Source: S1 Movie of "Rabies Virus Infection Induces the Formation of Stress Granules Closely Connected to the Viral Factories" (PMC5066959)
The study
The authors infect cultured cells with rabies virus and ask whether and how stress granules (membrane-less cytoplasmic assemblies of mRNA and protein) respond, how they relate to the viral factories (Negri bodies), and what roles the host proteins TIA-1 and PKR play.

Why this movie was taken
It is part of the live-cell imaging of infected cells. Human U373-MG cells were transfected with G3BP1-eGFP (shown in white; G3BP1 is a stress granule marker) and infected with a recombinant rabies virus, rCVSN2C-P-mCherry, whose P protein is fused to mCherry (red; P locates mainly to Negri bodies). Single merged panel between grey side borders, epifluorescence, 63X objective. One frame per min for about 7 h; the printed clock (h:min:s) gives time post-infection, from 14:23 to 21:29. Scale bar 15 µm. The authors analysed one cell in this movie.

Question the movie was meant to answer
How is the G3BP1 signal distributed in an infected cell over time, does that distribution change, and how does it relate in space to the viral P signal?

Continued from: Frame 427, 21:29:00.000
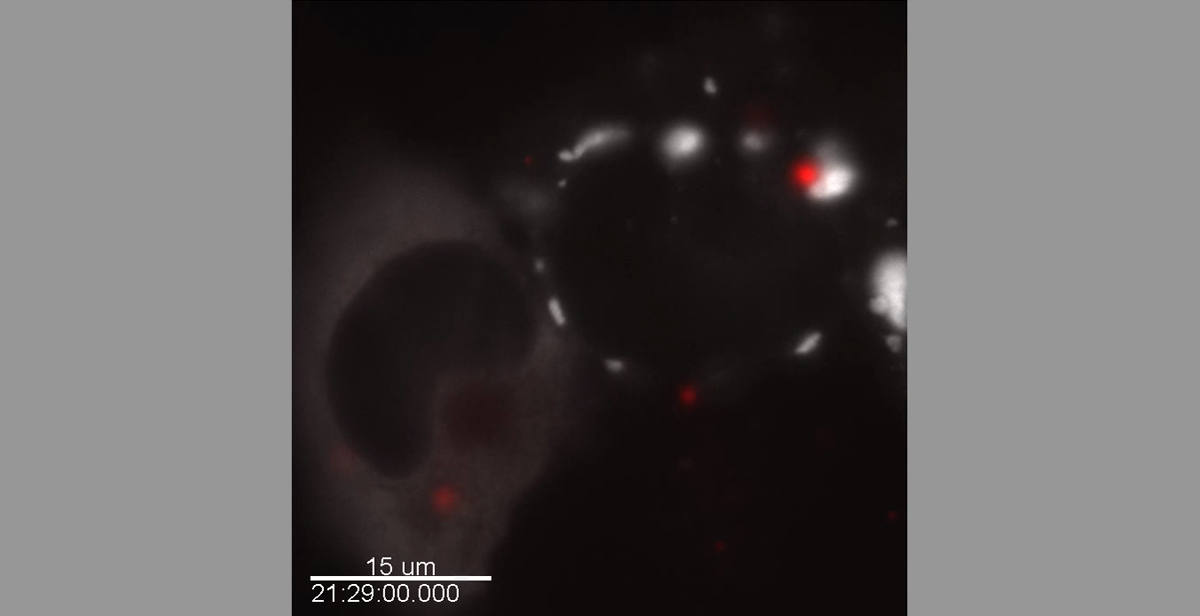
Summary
Rabies virus concentrates P protein in Negri bodies, while stalled host translation can condense mRNA with G3BP1 into stress granules. At 14:23 the larger infected cell already holds a P-rich body about 2 µm across, probably a Negri body, but its G3BP1 is diffuse. Between 14:38 and 14:42 G3BP1 condenses cell-wide into fine foci, which number about 90 at 14:46 and coarsen to about 55 larger granules by 15:05. PKR signalling through eIF2α is the probable trigger, but nothing here reports it.

From about 15:24 the granules gather around the nucleus. They fuse, stretch, break and recoil, as in a dumbbell at 17:46 and a thread that beads at 20:22–20:29, so they behave as slow, deformable liquids under cellular forces. The Negri body docks, releases and recaptures granules, shows a small G3BP1 dot within its outline for about an hour (roughly 14:52–16:00), is partly wrapped around 21:02, and still touches a granule at 21:29. Granules persist for almost seven hours. The neighbouring cell keeps diffuse G3BP1 throughout, even though its larger P focus more than doubles in signal.

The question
In the larger cell, G3BP1 changes from diffuse cytoplasmic signal (14:23–14:38) to many foci (14:42), then to large, persistent granules (15:05–21:29). Granules repeatedly lie against the main P body, as at 16:09, 17:58 and 21:29, but the two signals stay in separate compartments. The one overlap, a compact dot in the viral body's outline, could be a granule enclosed by it or lying above or below it. Contact is frequent, sometimes lasts more than an hour, and is reversible, as the gaps at 19:03 and 19:25 show.

The movie answers the distribution question clearly for this cell. It answers the spatial one only partly: widefield projection and defocus hide depth, small molecular exchange would not show, and one cell without an uninfected control cannot prove that infection caused the granules.

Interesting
1. Two P-positive cells respond differently, and the one without granules goes on accumulating P. The neighbour may be at an earlier infection stage, make less detectable RNA, or have less PKR. In the study's second movie another infected cell forms granules at about 15:32 and dissolves nearly all of them by 16:46, so duration also varies between cells. The differences are clear, their cause unknown. Many cells could be tracked for P, G3BP1 level, granule onset and loss, then stained for phosphorylated PKR and eIF2α.

2. Negri bodies may have a weakly sticky surface. Contact that tapers under pulling (18:09–18:11), returns after separation (about 19:35) and wraps partly (21:02) suggests partial wetting; granules also lie along the viral body in the second movie. I am moderately confident, since confinement could mimic it. Close contact without mixing, with small granules inside some Negri bodies, has been reported in this cell type (PMC5498545). Fast 3D imaging could settle whether the dot seen here was enclosed and compare contact times with simulated crowding, and RNA imaging could look for transcripts at the interface.

3. The main viral body stays about 2 µm wide and the small P focus gains no lasting signal while granules persist, whereas P rises in the granule-free neighbour. Translational arrest might limit viral growth, or the older factory may be at steady state. Confidence is low: the main body's signal is saturated, bleaching is unknown, and in the second movie the main viral body grows from about 1.6 to 1.95 µm, partly while granules are present. Volumes could be compared in granule-positive, granule-negative and PKR- or TIA-1-depleted cells.

